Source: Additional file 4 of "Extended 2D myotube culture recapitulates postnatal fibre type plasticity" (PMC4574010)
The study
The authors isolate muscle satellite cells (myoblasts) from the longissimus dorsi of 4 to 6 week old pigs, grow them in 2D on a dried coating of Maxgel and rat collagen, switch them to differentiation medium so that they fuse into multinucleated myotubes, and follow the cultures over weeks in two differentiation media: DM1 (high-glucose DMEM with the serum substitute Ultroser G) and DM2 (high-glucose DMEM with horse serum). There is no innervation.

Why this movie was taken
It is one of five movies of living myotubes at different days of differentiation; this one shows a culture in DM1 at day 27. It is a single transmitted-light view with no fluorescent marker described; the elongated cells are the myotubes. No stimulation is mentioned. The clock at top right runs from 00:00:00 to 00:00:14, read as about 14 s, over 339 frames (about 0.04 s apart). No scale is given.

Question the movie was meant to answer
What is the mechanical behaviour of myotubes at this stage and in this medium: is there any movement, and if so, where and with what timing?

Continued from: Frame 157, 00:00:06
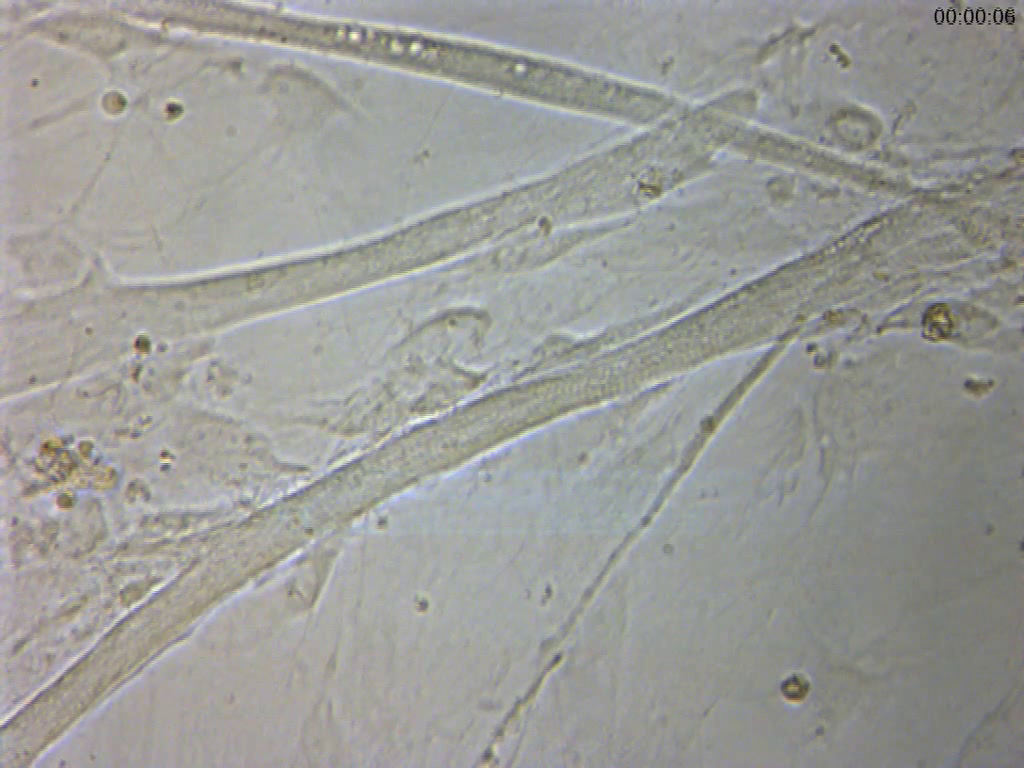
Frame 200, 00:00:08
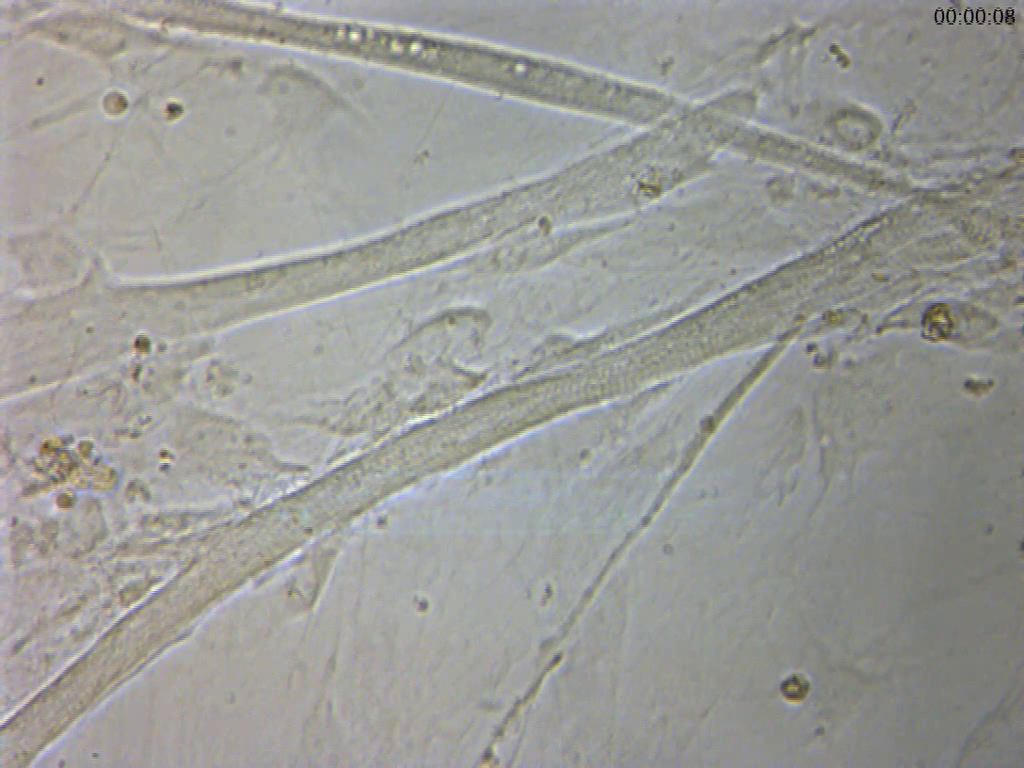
The third myotube starts no contraction through this whole interval of nearly two seconds. Its edges, the flat cell's tip along its upper flank and the triangular process on its lower flank look still, but the middle and lower-left lengths keep creeping toward the lower-left end by a few per cent of the earlier pull. Active force is probably low, with cytosolic calcium low, while viscous matrix and adhesions give back their last strain; a slow decay of residual active tension would look the same. The fine transverse bands along the middle stay in place, again consistent with aligned sarcomeres.

With the rest just before it, this pause is now about as long as the one between the first two contractions. If something in this cell, such as slow membrane depolarisation or refilling calcium stores, sets a cycle of about 3.6 s, a third contraction should come about now; a much longer silence would favour irregular firing. The uppermost and second myotubes also remain still, so neither shows activity of its own while the third is quiet.

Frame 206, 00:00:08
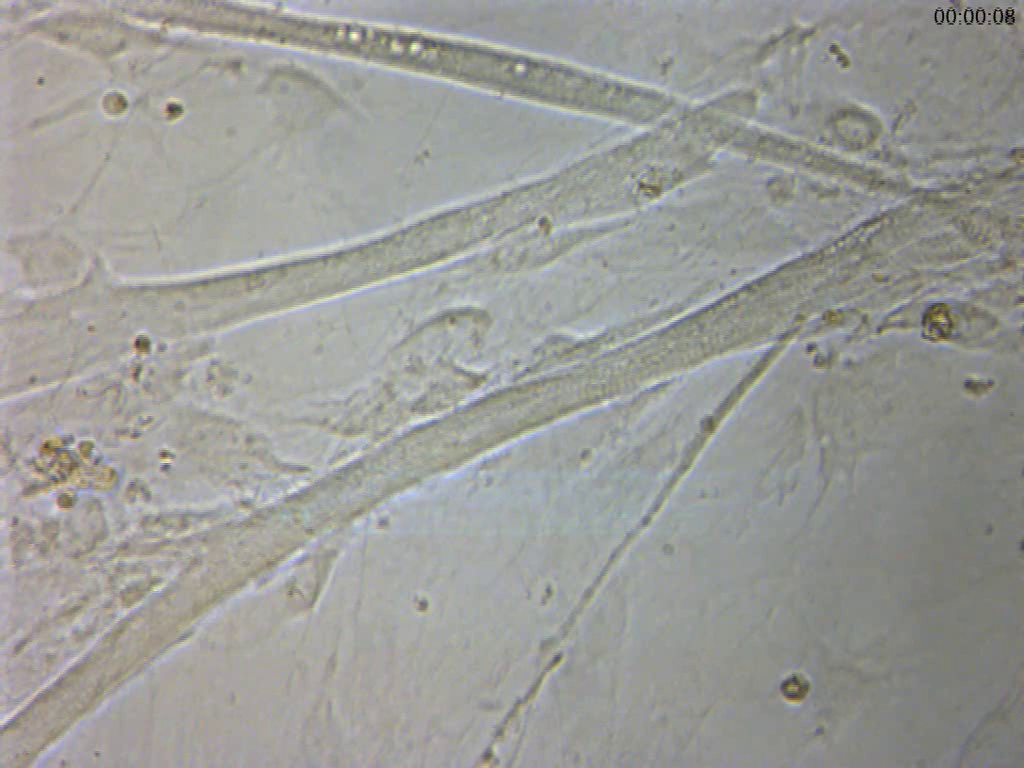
The third myotube appears to be starting its third contraction, about four seconds after the second began. It holds still for roughly the first tenth of a second. Its middle and lower-left lengths then begin a small shift toward the better-anchored upper-right end and the lower flank, and the flat cell's tip and the debris along the lower flank start to follow. Particles on open substrate stay put. The movement is far smaller than the earlier pulls, but its direction matches their onset. Calcium has probably just been released again, with the first cross-bridges taking up slack before the attachments stretch much.

If the pull continues, the similar intervals would favour a pacemaker-like cycle within this cell, such as slow depolarisation or refilling of calcium stores, over irregular firing, though three events are few. The fine bands along its middle look blurred now, probably from motion or compression rather than lost order. The uppermost and second myotubes show no pull of their own.

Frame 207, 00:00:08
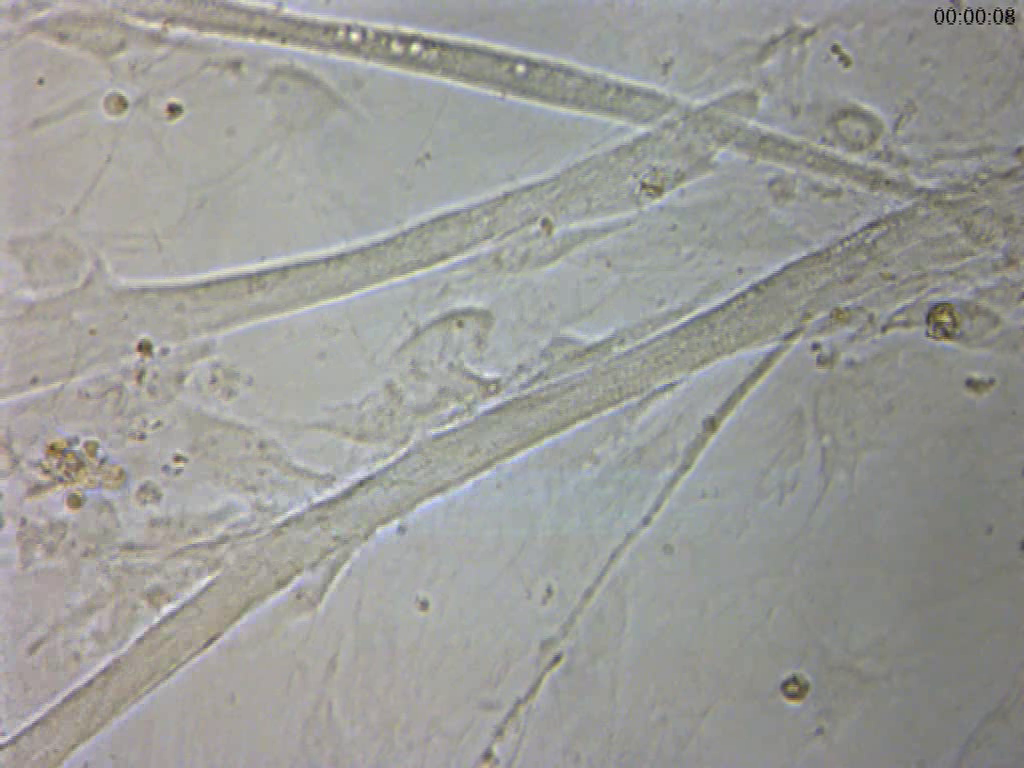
The third myotube's small shift has grown into a full third contraction within about a twentieth of a second. The onsets are separated by about 3.6 and 4.0 s, so the activity now looks rhythmic, though not perfectly even. This favours a slow pacemaker-like process in this cell, such as gradual depolarisation or refilling of calcium stores, over fully irregular firing, although neither is visible and three events remain few.

The middle and lower-left lengths again move toward the better-anchored upper-right end and the lower flank, by nearly the same distance as in the earlier pulls. The triangular process is stretched into a narrower strut as its base is carried away from a nearly fixed tip, and the myotube's edge bends where it joins, probably because that attachment resists the load. The flat cell's tip follows, and the debris cluster farther out shifts by about a third as much as the myotube, so force fades with distance through adhering cells and matrix, while an open-substrate particle stays put. The uppermost myotube moves only at the end converging on the third and the second is only slightly nudged. Relaxation has not begun.

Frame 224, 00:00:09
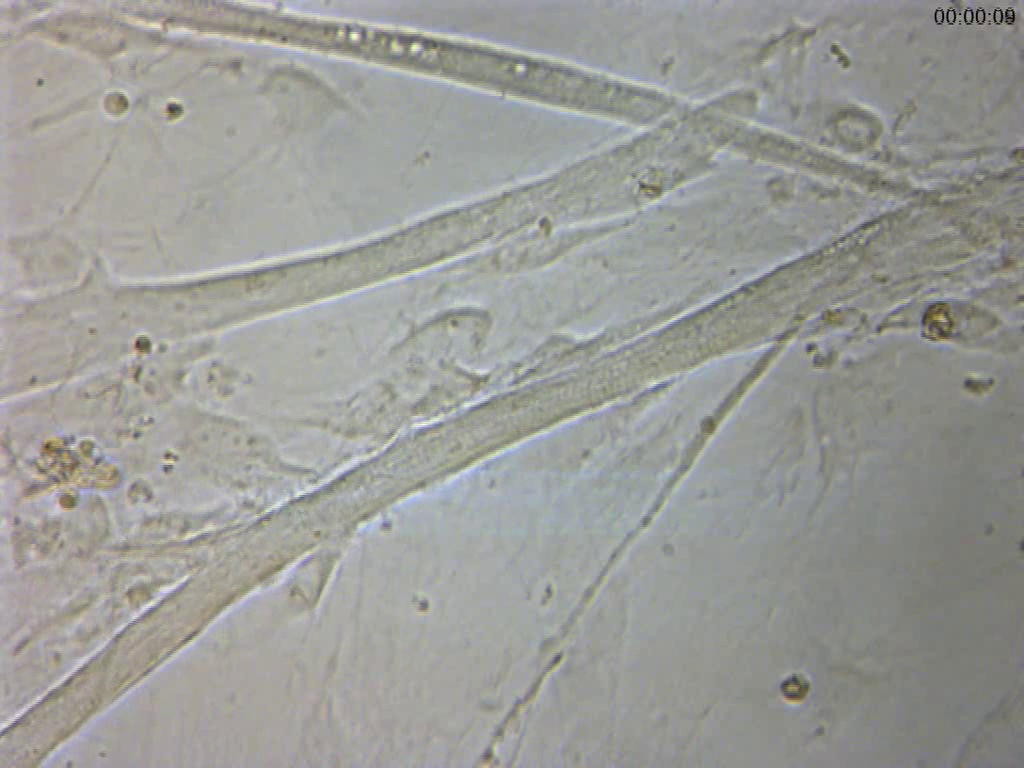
The third myotube holds its third contraction for about a quarter second, then starts to relax. As before, the upper-right end returns first and slips slightly past its rest position, while the middle and lower-left lengths slide back more slowly and still have about a third of the way to go. A plateau of about the same length has now preceded all three releases, which began at about 1.2, 4.8 and 8.8 s. The repeating cycle therefore covers the whole contraction, not just its onset. Probably each activation releases a similar calcium load, and recoil begins once reuptake lets enough cross-bridges detach.

The flat cell's tip retreats with the myotube, and the debris cluster farther out shifts back too, so the surrounding cells and matrix return stored elastic energy. The triangular process widens again as its base swings back about its nearly fixed tip, showing that this attachment survives a third load. Fine transverse bands can be seen in the middle length, which supports the view that their earlier blurring was not lost order. The uppermost myotube is displaced only where it converges on the third and the second moves only slightly; relaxation is incomplete.

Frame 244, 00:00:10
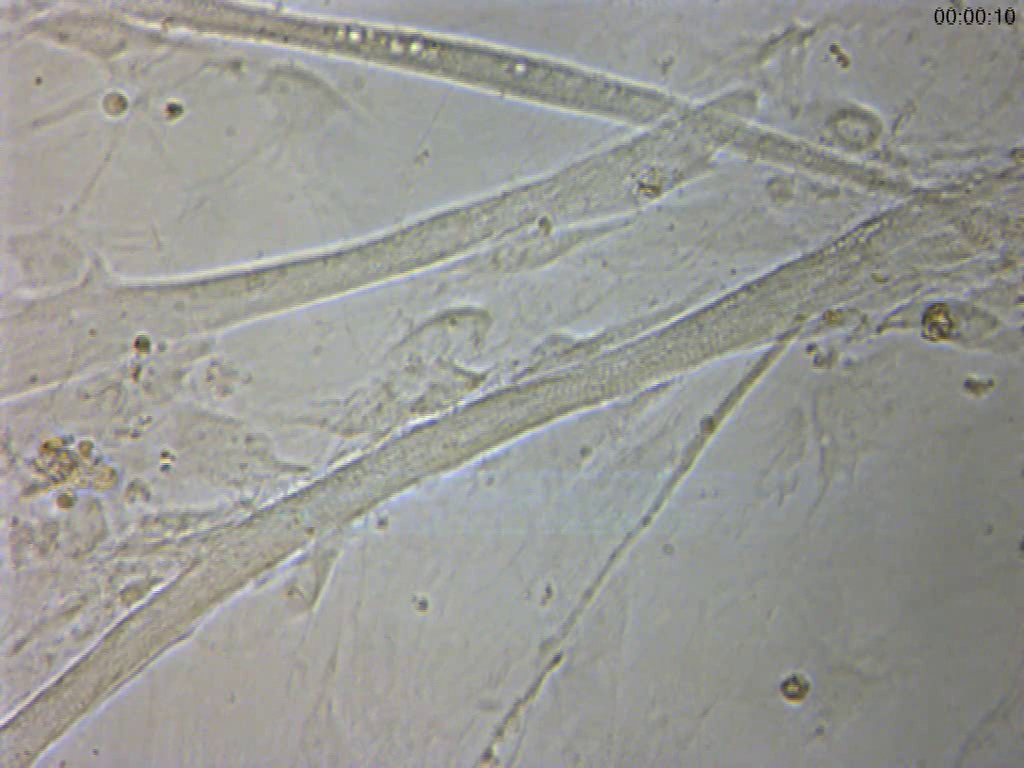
The third myotube completes most of its third relaxation and comes nearly to rest. It slides back toward its lower-left end and toward its upper flank, covering most of the remaining distance in roughly the first 0.4 s, then settles only slightly and slowly, while the upper-right end recovers from its small overshoot. The fast slide that slows again fits recoil of stretched attachments, probably as calcium reuptake lets the remaining cross-bridges detach.

The kink along the myotube's upper edge, beside the flat cell's tip, smooths out as the load falls, as after the first two pulls. Debris along the lower flank returns with the myotube, and the triangular process swings at its base about an almost unmoved tip, so this attachment has held through three full cycles. An open-substrate particle stays fixed.

Contraction and relaxation again fit mostly within two clock seconds, so each cycle probably turns over a similar amount of calcium. The other two myotubes show no delayed contraction. If the rhythm of 3.6 to 4.0 s holds, the third should rest until clock second 12.

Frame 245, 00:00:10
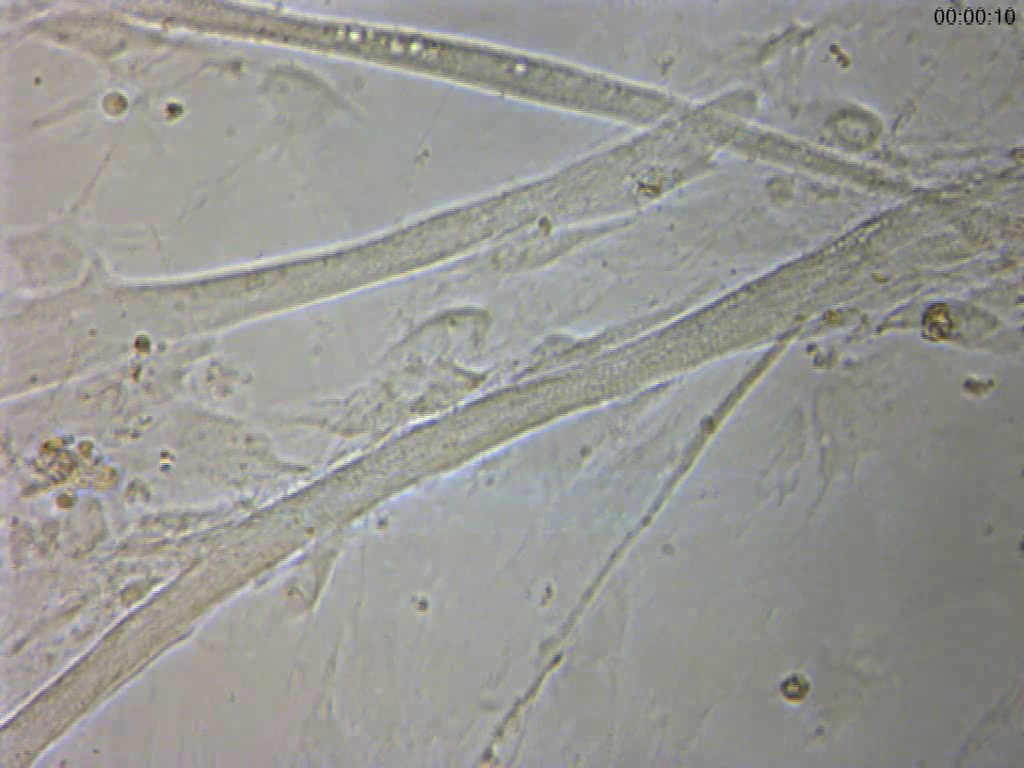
The third myotube stays at rest, with no measurable recoil and no early fourth contraction in this moment of a few hundredths of a second. Its edges, the flat cell's tip along its upper flank and the triangular process on its lower flank all hold position, so the third relaxation is close to complete and the attachments have probably come near the same balance of tension as after the first two. Cytosolic calcium is probably low, while whatever sets the cycle, such as slow depolarisation or refilling of stores, would be running without mechanical output.

The uppermost and second myotubes also remain still, including where they cross, so neither shows activity of its own here. So brief a view cannot reveal slow creep or test the rhythm; the useful check is whether the third myotube pulls again near clock second 12.

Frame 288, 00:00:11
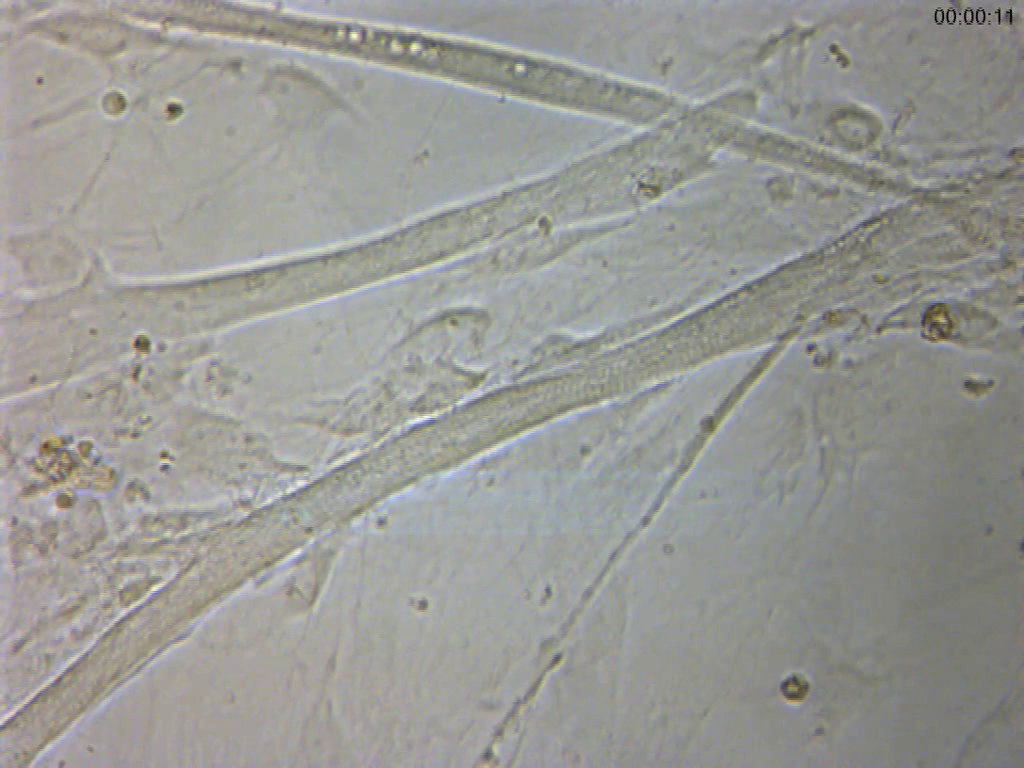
The third myotube rests through the remainder of clock second 10 and through second 11, with no early contraction. Its edges look still, as do the flat cell's tip on its upper flank, the triangular process on its lower flank and the junction with the thin process. As in the previous pause, though, its middle and lower-left lengths creep on toward the lower-left end by a few per cent of the earlier pull. Active force therefore stays low, probably with cytosolic calcium near its resting level, while viscoelastic attachments go on relaxing. The fine transverse bands along its middle remain in register, as expected of sarcomeres that keep their alignment after three contractions.

This pause is now about as long as the earlier two, so a pacemaker-like process, if there is one, should be close to threshold. No local twitch or ripple is visible so far, though a slow depolarisation or a refilling calcium store would not show in transmitted light. The uppermost and second myotubes also stay still. Clock second 12 will be the real test of the rhythm.

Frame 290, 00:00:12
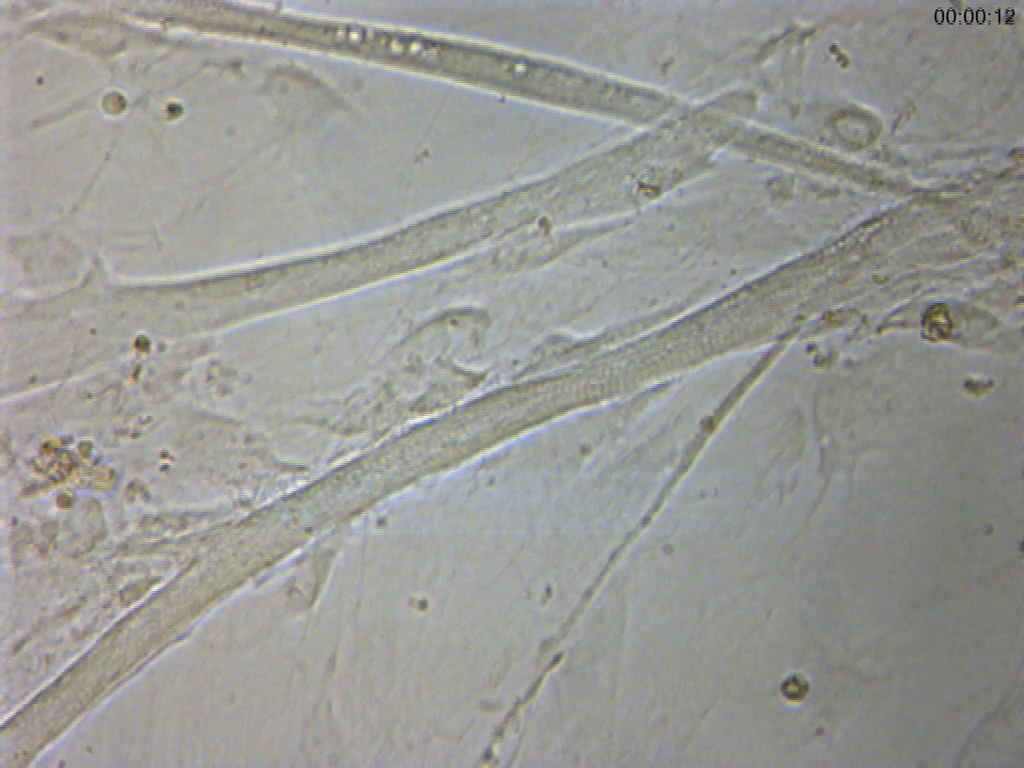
The third myotube is still at rest as clock second 12 begins, with no fourth contraction yet. Its edges, the flat cell's tip on its upper flank and the triangular process on its lower flank all keep their positions. Active force in the cell is therefore still too low to move its attachments, probably with calcium held near its resting level.

This does not count against the four-second rhythm: only the first moments of second 12 have been seen, and the first and third contractions also began after a short quiet spell within their own clock seconds. If a slow depolarisation or refilling calcium store is timing the cycle, it has not yet visibly triggered the myofibrils. The uppermost and second myotubes are also still, so nothing in view has pulled ahead of the third. The remainder of this second is the real test.

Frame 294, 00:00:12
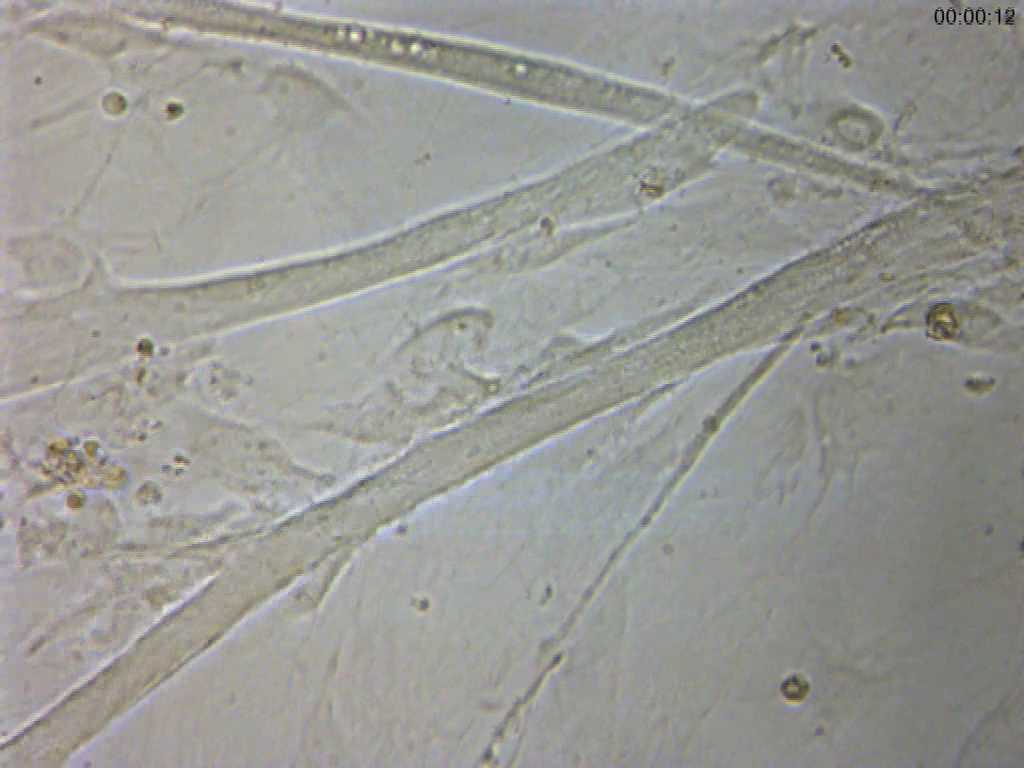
The third myotube contracts for the fourth time, early in clock second 12 as the rhythm predicted. The onsets are now separated by about 3.6, 4.0 and 3.6 s, which strengthens the case for a pacemaker-like process over irregular firing, although an unseen external trigger cannot be excluded.

The cell goes from rest to drawn-up in under a fifth of a second, faster than its relaxations, and is caught partway. At that moment its lower-left and middle lengths have each covered about two fifths of their travel and the upper-right end slightly less, with no resolvable travelling wave. This suits rapid calcium release along the syncytium, probably triggered by a membrane action potential, with slower reuptake limiting relaxation. Action potentials in cultured rat muscle spread at 150–200 cm/s [PMC5095645], too fast for a movie of this rate to follow.

The flat cell's tip and nearby debris are dragged along, and the debris cluster farther out shifts less. The triangular process narrows as its base is pulled from a nearly fixed tip. Open-substrate particles stay put. The uppermost myotube moves only at the end converging on the third and the second is only nudged, so activation again looks private. Relaxation is not yet seen.

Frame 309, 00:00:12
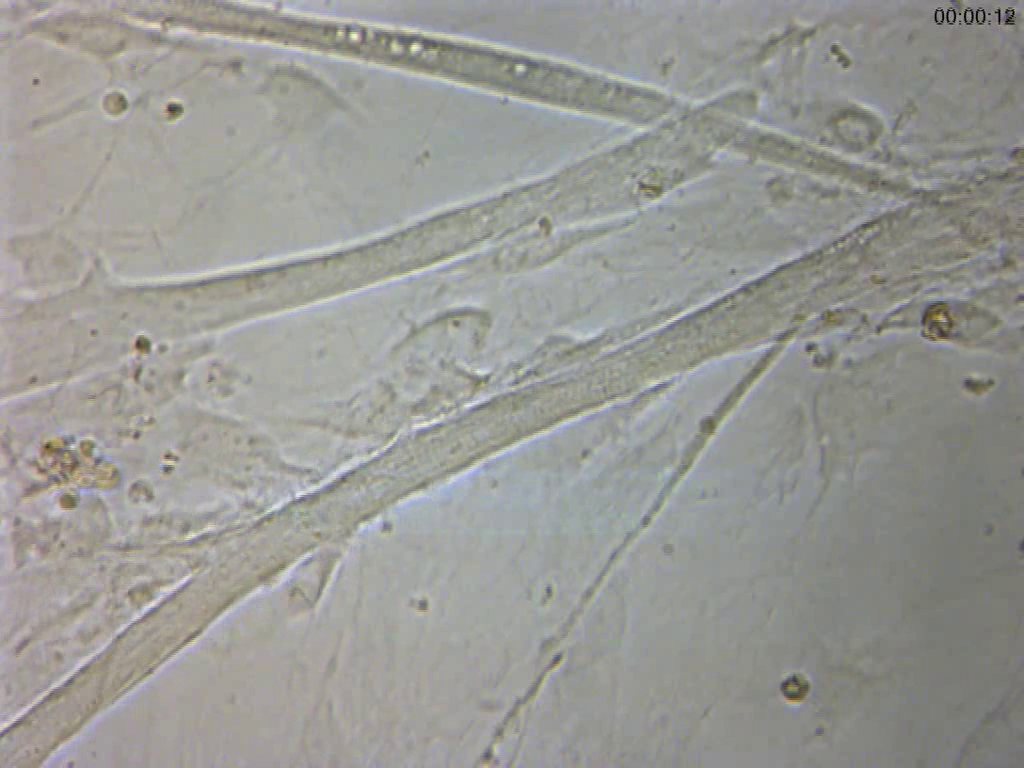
The third myotube passes the end of its fourth pull and begins to relax. It holds its drawn-up position for roughly the first fifth of a second. Its upper-right end then returns first and slips a little past its rest position, while the middle and lower-left lengths slide back toward the lower-left end and upper flank, slowly at first, and still have about a third of the way to go. Cross-bridges are probably detaching as the sarcoplasmic reticulum takes calcium back up, so the stretched attachments recoil.

The flat cell's tip and the debris on both flanks return with it, and the triangular process widens as its base swings back about a nearly fixed tip. The upper edge keeps its kink during this slide, as in the earlier relaxations, probably because attachments there release unevenly.

Fine transverse bands remain visible. Release began at about 12.4 s, after a hold much like the earlier three, so each contraction keeps the same short course. The uppermost myotube is displaced only at its converging end and the second moves only slightly, passively.

